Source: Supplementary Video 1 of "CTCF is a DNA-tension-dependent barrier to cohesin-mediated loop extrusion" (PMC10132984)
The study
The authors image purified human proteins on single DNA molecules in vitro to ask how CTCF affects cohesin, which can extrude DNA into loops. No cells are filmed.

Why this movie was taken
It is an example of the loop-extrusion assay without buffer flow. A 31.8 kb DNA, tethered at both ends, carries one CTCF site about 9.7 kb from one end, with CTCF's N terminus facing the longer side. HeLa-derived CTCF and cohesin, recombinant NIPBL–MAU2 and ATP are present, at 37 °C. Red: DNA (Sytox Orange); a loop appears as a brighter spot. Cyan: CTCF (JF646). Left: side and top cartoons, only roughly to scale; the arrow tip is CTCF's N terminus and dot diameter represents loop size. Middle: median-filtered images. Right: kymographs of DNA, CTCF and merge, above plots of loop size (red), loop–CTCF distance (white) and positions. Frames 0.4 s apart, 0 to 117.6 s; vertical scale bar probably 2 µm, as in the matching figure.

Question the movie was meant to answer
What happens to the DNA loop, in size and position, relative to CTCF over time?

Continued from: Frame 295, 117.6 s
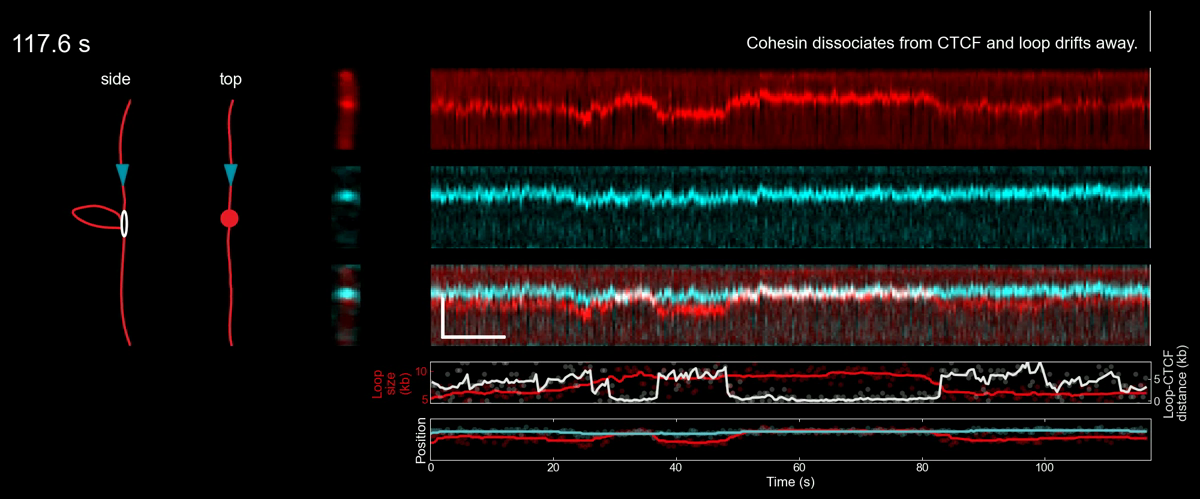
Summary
Cohesin, with NIPBL–MAU2 and ATP, gathers DNA into a loop, while CTCF sits at a fixed site with its N terminus facing the loop. Cohesin is unlabelled, so its behaviour is inferred from the DNA. A loop, plotted at about 5–6.5 kb, is present from the start and does not measurably grow for 20 s, while it drifts by a few tenths of a micrometre. Between about 21 and 25 s it grows at roughly 1 kb per second, taking DNA mainly from the long far arm, then loses about 3 kb back to that arm. Smoothing turns this burst into a gentle climb to about 9 kb by the first encounter. Cohesin meets CTCF from about 30 to 37 s, moves 5–7 kb away until about 48 s, then returns and stays from about 51 to 82 s with its loop near 9 kb. In the jumps near 30, 37 and 48 s, one arm loses about 4–5 kb and most or all of it reappears in the other, so cohesin probably slides while keeping its loop. After the second release the loop shrinks to about 6 kb within a few seconds, moves away, approaches CTCF again briefly near 102 s, and persists without regrowing to 117.6 s. CTCF stays on its site throughout. Tension may help limit growth, but it is only about 0.1 pN even at 9 kb.

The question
The loop grows from about 5–6 to 9 kb, largely before it meets CTCF. It then twice stops beside CTCF, for about 7 and 30 s, at nearly constant size, and is never seen to pass; in another movie of this study, passing is obvious because CTCF travels with the loop. It leaves the first time without shrinking and the second time while losing about 3 kb. The movie answers the descriptive question clearly: the 54.0 s frame shows arrest, 83.2 s release with shrinkage, and the full traces at 117.6 s the whole sequence. It answers the causal question only partly. The long second stay supports reversible anchoring by CTCF, but the loop also stalled at 38–48 s, and rested for its first 20 s, without contact. One molecule in one orientation cannot separate CTCF's effect from tension or an idle motor.

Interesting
First, the loop repeatedly jumps several kilobases in about a second without much change in size, both toward CTCF (30 and 48 s) and away from it (37 s). Cohesin may hold a loop yet let DNA slip through both sides. I am confident of the exchange between the arms, less so of its mechanism; a structure-based model gives cohesin a loose-grip state in which DNA can slip (PMC8313234). Labelling cohesin and comparing ATP with a non-hydrolysable analogue after loops form would separate sliding from reeling.

Second, the loop shrinks as it leaves CTCF the second time and does not regrow, although tension should have fallen slightly. Another molecule in this study also shrinks on release, so the link may be general, but the first release here shows it is not inevitable. Cohesin may have changed state, perhaps by losing NIPBL–MAU2. The size change is clear; the cause is a guess. Labelled NIPBL would show whether its departure precedes shrinkage.

Third, the loop reverses near 25–26 s, before touching CTCF. This looks like a switch of reeling side, but the loop loses about 3 kb to the far arm while CTCF's arm hardly changes, so slippage explains it better. I am moderately sure, because the loop spot is noisy. Measuring DNA on both sides of many loops, with and without CTCF, would show how often an apparent direction switch is really a slip.

